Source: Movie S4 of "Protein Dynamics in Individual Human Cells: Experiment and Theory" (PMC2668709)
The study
The authors follow fluorescently tagged proteins, expressed from their natural chromosomal locus, in single living human cancer cells over several cell cycles, and compare protein levels over time and between cells with simple mathematical models.

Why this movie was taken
It is the transmitted-light view of one clone of H1299 cells (non-small cell lung carcinoma) in which one allele of YB1, a transcription and translation regulator, carries YFP as an internal exon. No drug is mentioned for this movie. Only transmitted light is shown (grey, single panel); the YFP, and the red mCherry tags used to outline cells, are not visible here. Companion movies show the YFP and the overlay. Cells were filmed at 20× on fibronectin-coated coverslip-bottom wells, under controlled temperature, humidity and CO2. The caption gives one frame per 20 min and 46 h in total, but the file has 324 frames, which does not fit both figures, so the real timing is unsure. No clock or scale bar is visible in the first and last frames.

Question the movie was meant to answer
How do the cells of this clone look and behave, including when they divide, over the time in which the tagged protein is followed?

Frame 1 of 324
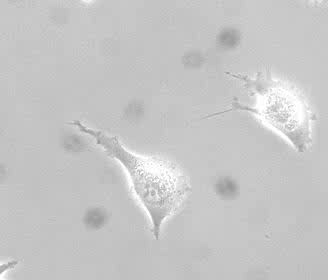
These are H1299 lung carcinoma cells living on fibronectin, which their integrins grip while actin polymerisation pushes protrusions out and myosin contraction draws the rear in. H1299 cells lack p53 and in culture typically divide about once a day: a spread interphase cell grows, rounds up for mitosis, splits and respreads. In this clone one YB1 allele carries YFP at its natural locus, so the tagged protein should be made under its own regulation. YB1 binds DNA and mRNA, but nothing here reports its level; the transmitted light supplies the shape, movement and division history against which the fluorescence in the companion movies can be read.

At the start the two complete cells are well separated, attached and in interphase, since neither is rounded and no division is under way. The central cell is stretched between a long, knobbly arm and a short, tapered tail, with a broad thin margin along one flank that is probably a lamella. Its granular centre holds the nucleus, with dark spots that are probably nucleoli, among vesicles and other organelles. Its neighbour is more compact, and its strong halo suggests a thicker body. The fine, straight strands on one side of it could be retraction fibres left as it moved away, or exploratory protrusions; only its later movement can tell.

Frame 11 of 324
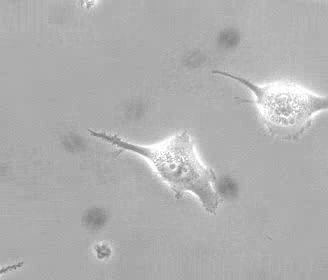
Both cells are changing their polarity by putting out new protrusions and letting go of old ones, a cycle of actin-driven extension, adhesion and myosin-driven retraction. The central cell first ruffles along its broad margin, which supports reading it as a lamella. It then pushes out a new front on the side away from its long arm, and only afterwards pulls in the short tail. Its body has shifted away from the arm, which has narrowed and now trails as the rear, probably held by adhesions not yet released.

The neighbour drops its lower tail and withdraws one fine strand, but its other strand lengthens early and then holds, while a thick new arm grows on the opposite flank. Its body has barely moved, so the strands were not simply retraction fibres left by travel; at least one was extended actively.

The central cell's probable nucleoli stay visible and neither cell rounds up, so both are still in interphase.

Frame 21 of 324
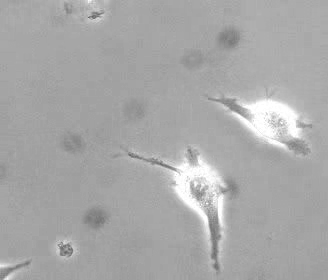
Both cells replace their long processes and narrow into more spindle-like shapes, so their polarity is still unstable. The central cell releases its trailing arm, as expected of a rear: the arm shortens and disappears, leaving fine threads that are probably retraction fibres, while a ruffle curls up beside its base. The cell then sends a thinner arm out again on that side, perhaps along adhesions left behind, so "rear" was only a temporary state. Its opposite front narrows and lengthens into a tapered process as the body follows it and thickens, shown by the stronger halo.

The neighbour spreads a ruffling lamella beside its old thin arm, then loses its thick opposite arm. Its body shifts away from that lost attachment, and the lamella narrows into a new arm while a shorter process forms at the other end.

The central cell's dark nuclear bodies become larger and more irregular, briefly inside a clear nuclear outline. They are probably merging or reoriented nucleoli; early chromosome condensation is possible, but neither cell has rounded up for mitosis.

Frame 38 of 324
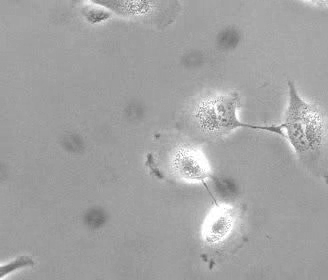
Both cells have divided, the neighbour slightly ahead of the central cell. Each withdrew its arms and rounded up, as expected when mitotic kinase activity loosens adhesions and stiffens the actomyosin cortex. Thin retraction fibres stayed behind; the central cell split along the line of its last two attachments. In other cells, such fibres help orient the spindle, so they may have done so here. The narrowing I read as unstable polarity was probably partly the start of rounding, and early chromosome condensation in the central cell now seems more plausible.

After cleavage, the daughters ruffle or bleb mainly at their outer ends, away from the furrow, then spread and pull apart. The neighbour's daughters are flat again, with dark probable nucleoli, suggesting rebuilt nuclei; the central cell's remain thicker. Strands still join each pair, probably intercellular bridges, so abscission may be incomplete. The close timing could mean the mothers were sisters, or be coincidence. Each daughter should inherit roughly half the tagged YB1, which transmitted light cannot show.

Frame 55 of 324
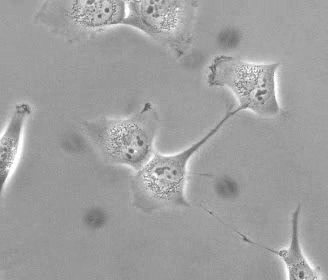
The four daughters have flattened into interphase shapes and resumed migrating, as expected in early G1 once adhesions and lamellae are rebuilt. The central cell's daughters, thick at first, spread within the first few frames. In the best-resolved nuclei, many small dark bodies become fewer and larger; this supports reading them as nucleoli, since new nucleoli elsewhere form at several ribosomal gene clusters and then fuse.

The two pairs separate differently. One of the central cell's daughters crawls away, trailing a beaded thread whose far end fades out short of its sister, so they have probably separated and the thread is now a tail or retraction fibre. The neighbour's daughters stay linked: one briefly thickens and rounds, then respreads with a ruffling front, while the other's side of the link grows into a tapered arm. That could be an uncut bridge, or an arm touching the sister.

This arm-bearing daughter also meets one of the central cell's daughters, and they stay side by side; H1299 cells may adhere weakly here, which contrast alone cannot show.

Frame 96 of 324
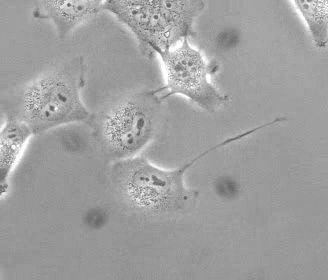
The four daughters stay in interphase and keep migrating, making and breaking contacts without settling into a sheet; none rounds up or divides. The neighbour's daughters come back together. The one that had moved off reverses, pushes its body toward its sister and settles against her flank, while the link between them shortens and is lost from view. That suggests no lasting bridge, though it does not reveal whether the link was an uncut bridge or a touching arm. The returning cell's new thread is its own tail: the tip stays put as the body advances, then the tail thins, as expected when rear adhesions outlast forward traction.

The remaining daughter of the central cell ruffles on its free side, leaves the sisters and meets an elongated cell, perhaps through contact-guided repolarisation; its sister has migrated out of view.

A cell from the neighbouring group touches the sisters, then retracts, leaving thin strands. Its stronger halo suggests a thicker body, possibly contraction or early rounding, but its probable nucleoli remain visible.

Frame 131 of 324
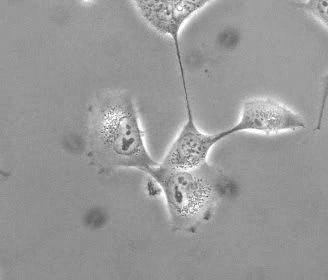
The cell from the neighbouring group divides, so its stronger halo earlier was probably the start of mitotic rounding. It lets go except for thin retraction fibres, becomes a sphere and splits in two. The daughters flatten within a few frames, and one extends a ruffling front on the side away from its sister. Their link persists and is drawn out; it is probably an intercellular bridge awaiting abscission. The other daughter crawls down against the older sisters, staying tethered to an upper cell by a strand that becomes longer and thinner. Both ends taper toward it, suggesting tension on a cell–cell attachment, though who made the strand is unclear.

The older sisters stay in interphase. The tailed one reverses, spreads back along its tail, which fades, and crawls past its sister, so the pair swap places, as their nucleolar shapes show. Contact does not fix their polarity. The central cell's remaining daughter pulls away, stretching and breaking its contact, and migrates out of view.

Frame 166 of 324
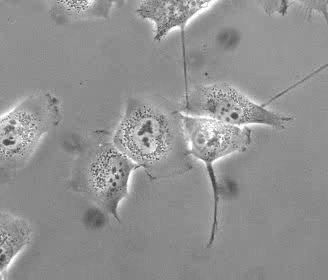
The young daughters complete their visible separation early. The link between them thins as they pull apart and is gone from view by frame 143, consistent with abscission, although the cut itself is not resolved. The outward-moving daughter then reverses, sends a ruffling front back and reaches the older sisters' group. The other flattens between the sisters. Both now show fewer, more distinct probable nucleoli, as expected if nucleoli are fusing in G1.

The older sister on the far side first drifts away from the group, then repolarises. She builds a strongly ruffling lamella beside the tether, and her body follows while her old attachment is drawn into a long tail. The tether outlasts the first daughter's departure and stays thickest toward the upper cell, so it is probably that cell's process. Her sister spreads broadly toward her.

Cells meet and partly overlap but keep their separate polarity. No cell rounds up, so this stretch is interphase growth and migration.

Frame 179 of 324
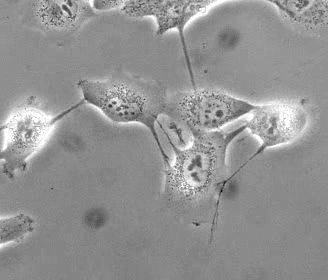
The group loosens and rearranges through interphase migration, and its cells resist separation mainly at a few narrow attachments. The tailed older sister repolarises away from the others: she ruffles on her free side, spreads there and moves past the returning young daughter. Her tail is pulled sideways and thins into a kinked thread, so its far adhesion probably still holds. Her broad sister advances a lamella the other way, opening a gap crossed by a narrowing arm that probably marks their remaining cell–cell attachment.

The young daughter that had stayed with the sisters drops its lower tail, ruffles upward and climbs away from the broad cell, drawing their contact into forked strands. The returning daughter loses its side thread, pulls in its long end and extends toward it, so the two meet. The tether from the upper cell persists.

A cell at the edge touches the staying daughter, then pulls back, leaving a straight strand. Its stronger halo suggests thickening, either contraction or early mitotic rounding; its probable nucleoli remain visible, and no cell divides.

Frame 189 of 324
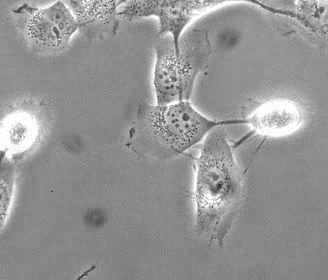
The tailed older sister rounds up, and the edge cell follows more gradually. The older sister goes from spread to bright and compact within about two frames, near 181, as expected when adhesions weaken and the cortex stiffens. Only arms to her neighbours and fine retraction fibres still hold her, so the thinning of her tail that I read as migration was probably partly this release. Her nuclear detail is lost, but her thickness alone could hide it. In the companion fluorescence film of this field, tagged YB1 is still concentrated in a compact nucleus in both cells, so the nuclear envelope is probably intact: they are rounding ahead of mitosis proper, in late G2 or prophase. From her birth at frame 28, she rounds after about 153 frames: roughly 22 h if the movie lasts 46 h, closer to the expected day than 51 h at 20 min per frame.

Her broad sister narrows and thickens, perhaps an early approach to mitosis, but keeps visible nucleoli and attachments.

The young daughters remain in interphase. The one that stayed with the sisters drops her tail and crawls up across the tether behind a ruffling front; the returning one spreads a lamella into the space vacated.

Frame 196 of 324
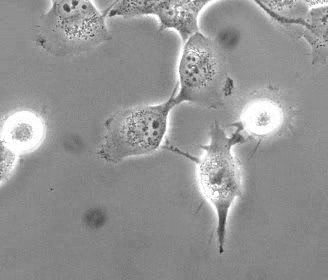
The broad older sister is now probably entering mitosis, strengthening my earlier suspicion. Her sharply outlined dark nucleoli turn into a patchy, irregular mass by frame 193 and her nuclear border fades, as in the central cell before it divided. This fits nucleolar disassembly and chromosome condensation, though individual chromosomes are not resolved. Her lower lamella also withdraws into a tapering tail as her body thickens, so she is probably loosening adhesions ahead of rounding.

The two rounded cells look alike but are at different stages. Tagged YB1 in the companion film spreads from the nucleus through the whole edge cell at frame 193, as expected at nuclear envelope breakdown, so she is in mitosis, before anaphase. The rounded sister goes from oval to nearly spherical while her tagged YB1 stays nuclear, so she has probably not passed that point.

The young daughters keep migrating in opposite directions behind ruffling lamellae, joined by a narrowing stalk. The lower one, which had returned to the group, loses her arm to the rounded sister by frame 193 and draws out strands to the broad sister. Her nucleus lies toward the rear with granular organelles ahead of it, as in many migrating cells.

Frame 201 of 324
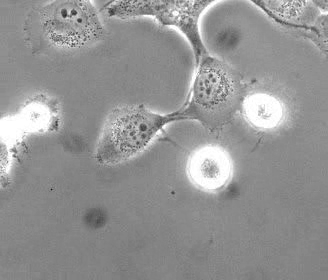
The broad older sister completes mitotic rounding, confirming that she was entering mitosis. She pulls in her upper lobe, then her tail, and is nearly spherical by frame 201, leaving fading threads to her neighbours, as expected when adhesions disassemble and cortical tension rises. Tagged YB1 in the companion film spreads from her nucleus through the cell at frame 199, so her nuclear envelope has probably broken down. Her sister, rounded about 16 frames earlier, still keeps the tagged protein in a compact nucleus. The first to round is therefore not the first to enter mitosis proper, and rounding alone does not time mitotic entry here.

The edge cell leaves its sphere at frame 197, four frames after her own envelope broke down, elongates and pushes out a ruffling or blebbing lobe beside a second bright mass. This is probably anaphase and cytokinesis, although its furrow is poorly resolved.

The young daughters remain in interphase, with distinct nucleoli. The one that had stayed with the sisters now lies on top; she spreads a lamella toward the rounded sisters and her nucleus follows, while the upper cell's attachment is drawn into a longer stalk.

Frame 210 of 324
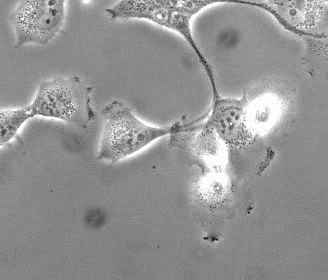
The broad older sister divides although she rounded later than her sister. She is a single sphere at frame 202 and two joined ones at frame 203, about ten frames after her nucleoli broke up and four after her nuclear envelope broke down. From about frame 205 her daughters ruffle and then spread lamellae, mainly away from the furrow, while a narrow waist, probably an intercellular bridge, still joins them. The upper one flattens against the young cells.

The first rounded sister remains uncleaved after almost 30 frames, about 4 h if the movie lasts 46 h. Tagged YB1 in the companion film is still nuclear, so this is probably a long wait in late G2 or prophase with a rounded body, rather than a cell held at the spindle checkpoint. She becomes oval by frame 210, which with her nucleus still intact is deformation, not anaphase.

The edge cell's division is now clear: its two daughters flatten, regain probable nucleoli and pull apart around a thinning link, as expected on entering G1.

The young daughter that stayed with the sisters advances a ruffling lamella between them; her body follows, stretching the upper cell's tether thinner.

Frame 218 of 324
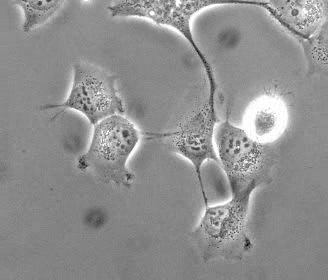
The broad older sister's daughters leave mitosis and enter G1: both flatten quickly by frame 213, and probable nucleoli reappear first in the upper one, then in the lower, as expected once nuclei reform and ribosomal RNA synthesis resumes. The lower daughter crawls away behind a ruffling front, drawing their link into a thin stalk that probably contains the intercellular bridge. The upper one spreads toward the upper cell's tether.

Their rounded aunt finally passes into mitosis proper. Her dark centre enlarges from frame 215, and in the companion film her tagged YB1, nuclear until 216, fills the whole cell at 217, as expected at nuclear envelope breakdown. She had by then been round for about 36 frames, 5 h if the movie lasts 46 h, so the delay lay before this step. Its cause is unseen; slow late G2 or weakened adhesion could explain it. She stays an uncleaved sphere with radiating retraction fibres.

The edge cell's daughters lose their long thread between frames 217 and 218, consistent with abscission or release of a stretched tail. One meets the returning young daughter, who moves her ruffling from near that contact to her lower side, possibly through contact inhibition of locomotion.

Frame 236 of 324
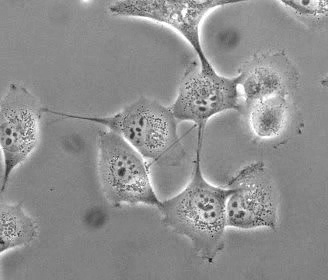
The long-rounded older sister finally divides: she is still one sphere at frame 222 and has two masses at frame 223. That is six frames after her nuclear envelope broke down, against four in her sister and in the edge cell, so her mitosis proper is hardly prolonged; most of her roughly 42 rounded frames, about 6 h if the movie lasts 46 h, came before it. Her exit is untidy: the lower mass stretches and a third, irregular lobe bulges beyond it at frames 226–228, but only two bodies remain by frame 229. The lobe was probably a large cortical bleb drawn back in. The upper daughter spreads first, then the lower; their nuclei are still indistinct.

Her nieces lose their stalk by frame 221, consistent with abscission. The young daughter that had stayed with the sisters migrates away from the dividing cell to the lower niece, drawing her contact with the upper niece into a new stalk, so that strand is a stretched attachment, not a division bridge. The returning young daughter, led by a ruffling front, ends up touching this sister again.

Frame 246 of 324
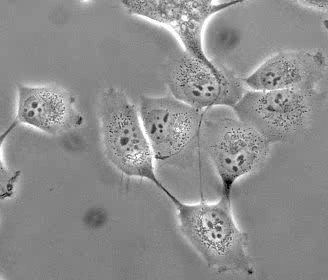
The long-rounded older sister's daughters have completed mitotic exit. The lower one flattens by frame 239, slightly after the upper, and both show irregular probable nucleoli by frame 241. Each appears to hold one nucleus, so the third lobe at cleavage was probably a bleb rather than a third daughter, although unequal chromosome segregation cannot be excluded here.

The rest of the group remains in interphase. The right-hand young cell is the lower niece, daughter of the broad older sister: she crawls upward behind a ruffling front that turns toward the central stalk, and reaches the new daughters. Her rear narrows into a dense tail still held at the lower cell, the young daughter that had stayed with the sisters, suggesting that adhesion release lags behind contraction. That lower cell advances a lamella the opposite way, and the stalk between her and the upper niece thins to a thread without breaking, as expected of a stretched attachment.

The left-hand cell of the group, the returning young daughter, ruffles at her upper end and moves up, stretching her contact with her sister, the lower cell. Her neighbour, one of the edge cell's daughters, loses the outlying cell from her long side process and withdraws it by frame 244.

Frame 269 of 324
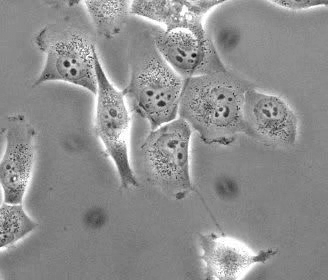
The lower cell of the group rounds up in preparation for mitosis, as her attachments fail one after another. She is the young daughter that had stayed with the older sisters. Her sister's arm, from the left-hand cell, is gone by frame 250 and the right-hand niece's stretched tail by frame 254; she then thickens, and her nucleoli become indistinct by frame 261. Anchored projections remain and she has not cleaved; tagged YB1 in the companion film is still nuclear, so nuclear envelope breakdown probably lies ahead. She was born at frame 109, so her cycle has already lasted about 160 frames, roughly 23 h on the 46 h timescale, close to the older sisters'. The niece stays in interphase: freed from her tail, she swings back toward the lower cell, where a thread still reaches that cell from the group.

The left-hand cell, the lower cell's sister, becomes a spindle with two tapered ends. Her nucleoli pale by frame 269, which could be early mitotic disassembly or her thicker body changing contrast.

The neighbour between them moves up, her nucleus behind her granular organelles. The long-rounded cell's daughters continue G1, one spreading into the group, with clearer nucleoli.

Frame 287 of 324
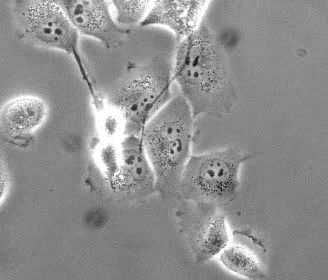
Two cells complete mitosis almost together, and they are the young sisters born at frame 109. The lower one releases her last arms and is a sphere by frame 275, when tagged YB1 in the companion film also leaves her nucleus; a compact dark centre at 278, probably aligned chromosomes, precedes two lobes at 279. Her daughters spread and ruffle by 287, one advancing a lamella toward the group. The left-hand sister's nucleoli dissolve into a patchy mass by 275, so their earlier paling was probably early disassembly. Her tagged YB1 leaves the nucleus at 280, she is round by 281 and cleaves at 283, still tethered to her upper neighbour by a strand that thins as that cell moves away; her daughters remain thick. Their cycles lasted about 170 and 174 frames, some 24 and 25 h on the 46 h timescale. Neither shows the older sister's long wait after fully rounding up.

At the far left, an edge cell drops her long tail by 280 and thickens into an oval, either from lost traction or early mitotic rounding. The other group cells stay in interphase and migrate downward, drawing a contact into a long thread across one neighbour.

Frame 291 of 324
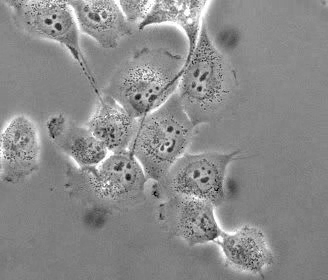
The two newborn pairs are leaving mitosis and becoming migratory G1 cells. In the left-hand pair, re-adhesion is uneven: the lower daughter sends out a ruffling lamella by frames 288–289, away from her sister, while the upper one stays thick until about 290. Actin-driven spreading therefore begins before nuclear detail returns; by 291 dark patches, probably reforming nucleoli, are visible. The upper daughter keeps the mother's tether, so that attachment outlasted mitosis.

The other pair, a few frames older, flattens further and pulls apart around a bright, narrow waist, probably an intercellular bridge not yet cut. Their small dark bodies fit early nucleolar reassembly, but are hard to separate from granules.

The far-left edge cell was not rounding for mitosis: from 288 she spreads downward behind a ruffling front and her halo weakens, so her thick oval was probably a pause after tail release.

The interphase cell above the group reverses upward behind a broad lamella, while the long contact thread persists across her.

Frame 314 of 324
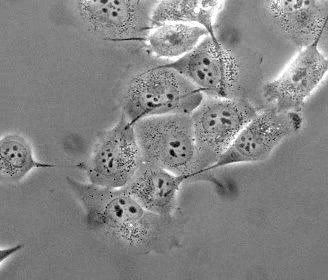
The newborn cells continue into G1 and disperse, while an upper cell of the group enters mitosis. Her nucleoli coarsen into irregular masses by frames 306–310; by 314 her nuclear detail is blurred and she is a thick, bright oval held by a stiff retraction fibre. This fits nucleolar disassembly and chromosome condensation followed by rounding, but she has not cleaved.

In both young pairs, nuclear detail sharpens and nucleoli become distinct. The outward left daughter crawls away behind a ruffling front, drawing her link to her sister from a thick tail into a thread. The outward right daughter fans out, turns her ruffles upward and settles against the group; her side of the link becomes a long tapered arm. Neither link visibly breaks, so abscission remains unresolved.

The left pair's inherited tether fails between 299 and 303, and its remnant recoils toward the older cell, so it was probably mainly that cell's tail. The reversing cell crawls clear of the long contact thread, which now bends sharply, suggesting it is anchored at the bend.

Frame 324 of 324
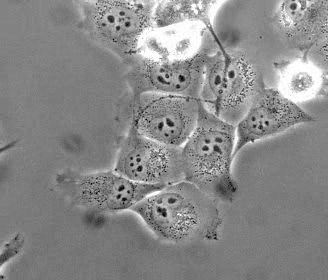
The upper cell completes mitosis and a spindle-shaped cell at the group's edge rounds up toward it, while the other visible cells continue interphase migration. The upper cell is a sphere by frame 316, when tagged YB1 in the companion film leaves her nucleus, and two joined lobes by 321, now with a dark mass in each, probably segregated chromosomes or re-forming nuclei. She cleaves about five frames after that nuclear envelope breakdown and rounds only just before it, so she lacks the older sister's long rounded wait. The edge cell's nucleoli turn patchy by 317; she shortens, is a bright oval by 321 and spherical by 323, keeping thin attachments. She has not cleaved, and her tagged YB1 is still nuclear at the end, so she is probably in prophase.

The outward left daughter loses her thread to her sister by 316 and migrates nearly out of view, consistent with abscission or tail release. In the right pair, the inner daughter repolarises behind a ruffling front, away from her sister; their link thins and is no longer clear at 324. The lowest cell ruffles the opposite way and withdraws her old flank.

The movie ends with unsynchronised divisions and continuing rearrangement; how the tagged YB1 is shared needs the fluorescence.

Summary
H1299 cells grow and migrate while spread on fibronectin. Actin pushes out lamellae, myosin contracts the body and old adhesions give way late, leaving tails and threads. For mitosis, nucleoli become indistinct and cells round, cleave and respread; nucleoli then return. Times below assume 324 frames in 46 h (about 8.5 min each).

The two starting cells cleaved at frames 28 and 32 (4–4.5 h). Their daughters migrated, and a neighbouring cell cleaved at 109 (15–16 h). An edge cell cleaved at 197, one older sister at 203 (29 h), and the other, round since about 181, at 223 (32 h). The young sisters born at 109 cleaved at 279 and 283 (about 40 h), and an upper cell by 321. Another cell is still round at the end. Between divisions, cells repeatedly reversed polarity and exchanged contacts. Division and immigration turned two separated cells into a crowded, loosely rearranging group.

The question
The movie answers this partly. It clearly shows attached, motile, proliferating cells: spread interphase (frames 1, 96, 246), rounding (189, 201, 324), cleavage (28, 32, 109, 203, 223, 279, 283, 321) and respreading (213, 239, 287). No cell visibly died, so the clone appears viable, but there is no untagged control. Four complete cycles could be followed: 175 and 195 frames in the older sisters, 170 and 174 in the young ones. That is roughly 24–28 h on the 46 h scale, but 57–65 h at 20 min per frame. Tagged H1299 clones average 21±4 h [PMC3492413], which favours the first without proving it. Some identities were lost through exit from view. YB1 level, localisation and partitioning cannot be read in transmitted light.

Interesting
1. Rounding is not the same as mitosis here. One older sister was round for about 42 frames, which looks like mitotic arrest, but in the companion film her tagged YB1 stayed nuclear until 216. She then cleaved six frames after it spread through the cell, against three to five in six other cells. The delay therefore lay before nuclear envelope breakdown, in late G2 or prophase, or she rounded early because adhesion weakened; which is unknown. The third lobe at 226–228 was probably a bleb. A cyclin B1 or CDK1-activity reporter with labelled histone and adhesions would separate these.

2. Sisters may keep similar cycle lengths: the young sisters, followed from one division to the next, differed by only four frames, but the older sisters by 20. In leukaemia cells, sister cycle times correlate strongly [PMC6303304]. Inherited cycle regulators could explain it, but two pairs cannot establish it. Tracking many families with a cell-cycle reporter, against unrelated pairs, would test it.

3. Thin attachments outlasted rounding and cleavage; one failed only at 302–303 and recoiled. They may retain tension and guide the daughters' respreading. Persistence is clear, function a guess. Laser cutting, with adhesion and membrane markers, would test tension, ownership and the effect on spreading.

